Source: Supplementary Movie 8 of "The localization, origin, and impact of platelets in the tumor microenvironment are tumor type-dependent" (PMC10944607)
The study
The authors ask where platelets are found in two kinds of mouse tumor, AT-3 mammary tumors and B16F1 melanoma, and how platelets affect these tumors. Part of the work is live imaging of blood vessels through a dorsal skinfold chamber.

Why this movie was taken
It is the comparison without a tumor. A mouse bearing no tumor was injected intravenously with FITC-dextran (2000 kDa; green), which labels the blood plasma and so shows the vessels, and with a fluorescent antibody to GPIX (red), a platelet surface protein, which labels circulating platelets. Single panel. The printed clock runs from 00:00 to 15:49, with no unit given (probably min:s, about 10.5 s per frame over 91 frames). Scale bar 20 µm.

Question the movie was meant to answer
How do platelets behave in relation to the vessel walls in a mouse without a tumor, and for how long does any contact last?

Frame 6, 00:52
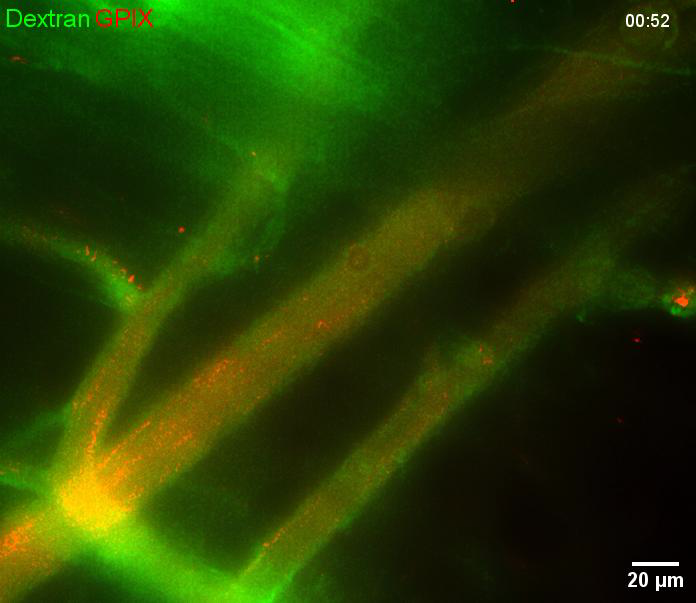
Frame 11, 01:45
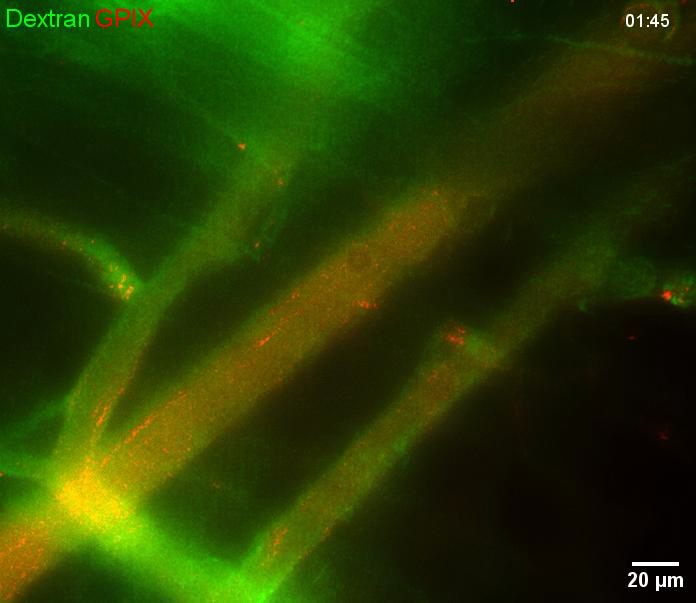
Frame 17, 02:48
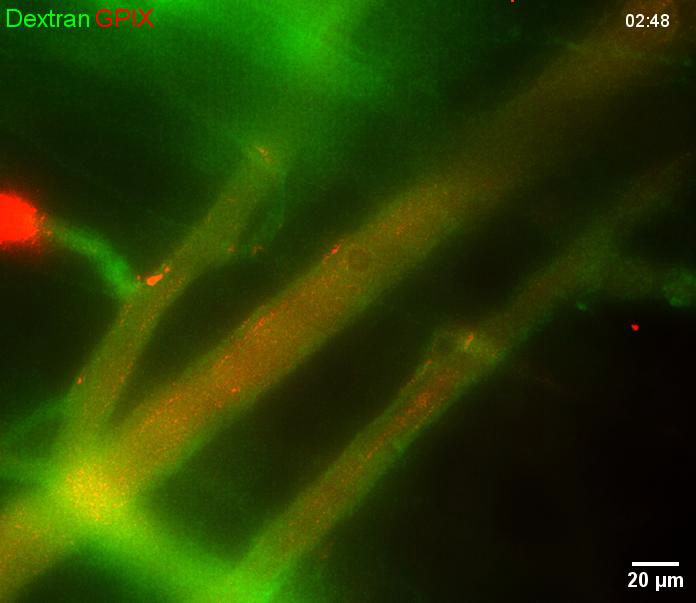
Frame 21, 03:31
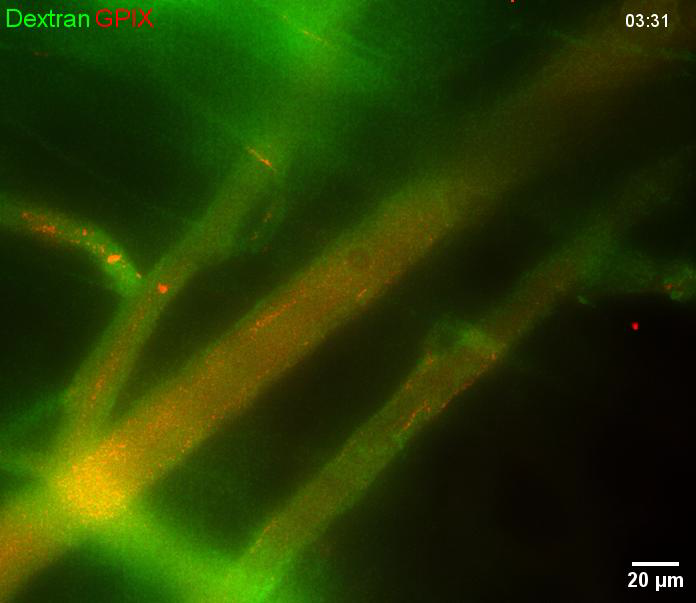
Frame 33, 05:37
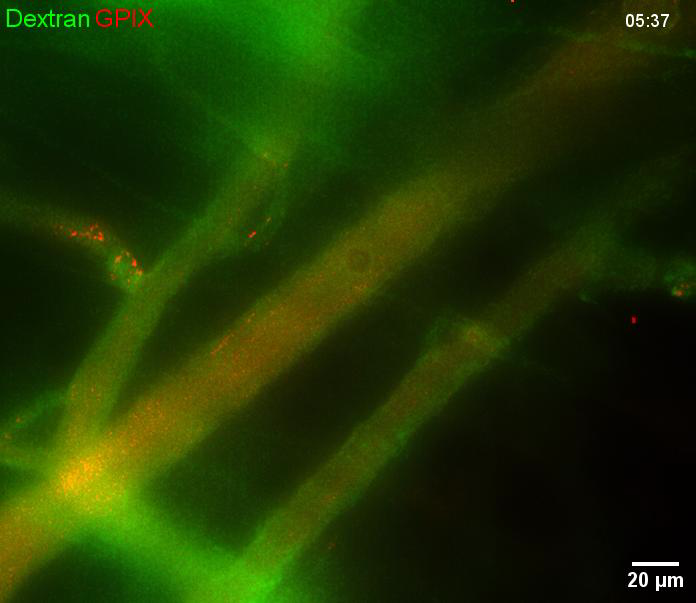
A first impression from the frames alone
A GPIX mass of 20 µm or more appears for one image and is followed by a train of smaller pieces. Seen: at 02:48 a very bright GPIX mass, cut off by the field edge, sits at the far end of a branch about half as wide. By 02:59 it is gone (notes), and at 03:09 to 03:31 the branch holds many clumps and spots. No other GPIX object in the movie is nearly as bright. Established: GPIX is also a megakaryocyte-lineage protein, and megakaryocytes and large fragments of them can circulate. Inference: it may be a loose platelet aggregate, clumped antibody, or, less likely, a megakaryocyte or proplatelet fragment breaking up. Platelet release or disaggregation in a tumor-free skin vessel would be worth knowing. Saturation and defocus exaggerate its size, and the link to the later clumps is not tracked.

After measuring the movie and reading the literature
A platelet-marked plug passes through healthy skin vessel
In one image of a tumor-free mouse, a solid body carrying a platelet marker fills a small skin vessel, and the next images hold the movie's largest burst of small platelet clumps there; a loose platelet clot is the likeliest source, but neither its identity nor its break-up was tested.

What could not be tested comes first: nothing here identifies the body (no CD41, isotype or nuclear label), and at one image per 10.5 s neither flow direction nor break-up can be followed. The finding is one event, in 1 of 91 frames, in one branch of one mouse.

The event is real. In frame 17 a GPIX-bright body sits at the field edge on the axis of a thin branch, about eight times the area of the next object by the same filter. Red elsewhere is steady. Dextran is missing at the same place: the local green ratio is 0.49, and 0 of the other 90 frames fall that low (mean 0.84, minimum 0.67). Simulated JPEG compression does not make such a void. A body that excludes plasma filled the lumen. The lumen is about 15 µm wide and the red is clipped, so 20 µm or more is probably too large across the vessel; its length is cut by the field edge.

The first reader's train of pieces is also there. My first count was faulty, because its region missed clumps that are plain in frame 70. Corrected, the branch rises from 55 px in frame 17 to 1254 in frame 18, the highest of 91 frames, and stays high to frame 25 (p = 0.011, window chosen after viewing). The central vessel is not significantly raised then (p = 0.12). So the mass and the burst are linked in time. Whether the clumps are its pieces is unproved: frames 7-11 held a burst without a visible mass, and clumps continue at a mean of about 190 px to the end, with later peaks.

I judge a loose platelet aggregate most likely (about 72%). Smaller clumps of the same marker are frequent in this branch, and the paper's stationary B16F1 microthrombi look alike. A surgical clot upstream is plausible, since chambers were implanted on the day of imaging (stated for tumor mice; inferred here), but the clump load gives no sign of a source running out. Clumped antibody (13%) and a megakaryocyte or fragment (8%) remain.

None of five other movies shows such a passing mass, but all are tumor mice and three are very short. The paper reports only rare, transient, short interactions for this mouse, and its intravital figure has no tumor-free panel. The nearest opened paper describes large aggregates sloughing off into blood after LPS. What is new is one such event in tumor-free skin; its main use is to caution about this single reference recording.

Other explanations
1. Clumped antibody or label, bare or coated with platelets: about 13%. For: far brighter than any other object, single event, labelled reagent given i.v. Against: clumps of the same marker are frequent without it. Dextran exclusion does not separate it, since any solid body displaces dextran. Missing test: labelled isotype.
2. Megakaryocyte or large cytoplasmic fragment: about 8%. For: circulating megakaryocytes are mostly 20-49 µm and of the GPIX lineage; a body followed at once by the largest clump burst is what break-up would give. Against: platelet release in the lung takes 20-60 min, and in arterial blood these cells are markedly reduced and mostly naked; an earlier burst had no visible mass; no nucleus or proplatelet is resolved. Missing test: nuclear dye and CD41.
3. Leukocyte cluster with platelets, autofluorescent debris or other: about 6%. No Gr-1 label in this movie.
4. Imaging artefact: about 1%. Steady background and a coincident green void in 1 of 91 frames speak against it.
Change shared by all vessels: no support. The central vessel is not significantly raised in frames 18-25 (p = 0.12) and does not follow the branch (r = 0.10, p = 0.21), though it was also busy in frames 5-11 and 19-23.

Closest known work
Nearest opened: PMC3176312. Intravital platelet imaging; after LPS, large platelet aggregates keep 'sloughing-off into circulation'. Same: large platelet aggregates released into flow. Differs: liver, LPS, anti-CD49b; in untreated livers larger aggregates did not form.
PMC10944607 (opened): same label and chamber; stationary occlusive microthrombi in B16F1. Differs: tumor, stationary; none described for the tumor-free mouse.
PMC9745136 (opened): review; megakaryocytes and fragments circulate and lodge in mouse lung, told apart from aggregates there. Differs: lung, reporter mice.
PMC12421804 and PMC12507435 (openings only): context.
Left as new: one passing lumen-filling GPIX body, followed by a clump burst, in tumor-free skin. Checks found no such report; the search covers titles and abstracts only.

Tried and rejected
Red flash or splice: background steady; interframe difference 4.1 against median 2.9, attributable to the mass and clumps. Compression as cause of the green void: JPEG simulation, qualities 30-90, two chroma samplings, no void; real codec not reproduced. First clump count: its region missed clumps seen in frame 70; replaced by a check, which reversed two of my statements (rank and p value of the burst; decline after frame 26). Upstream source running out: not supported. Field-wide cause of the burst: no support in the central vessel. Fragment budget: permits break-up, does not show it. Transient-object search in five other movies: largest 267 px (Movie 10) and 152 px (Movie 2) against 1240 px here; scales differ and Movie 10 was searched at looser thresholds in alternate frames.

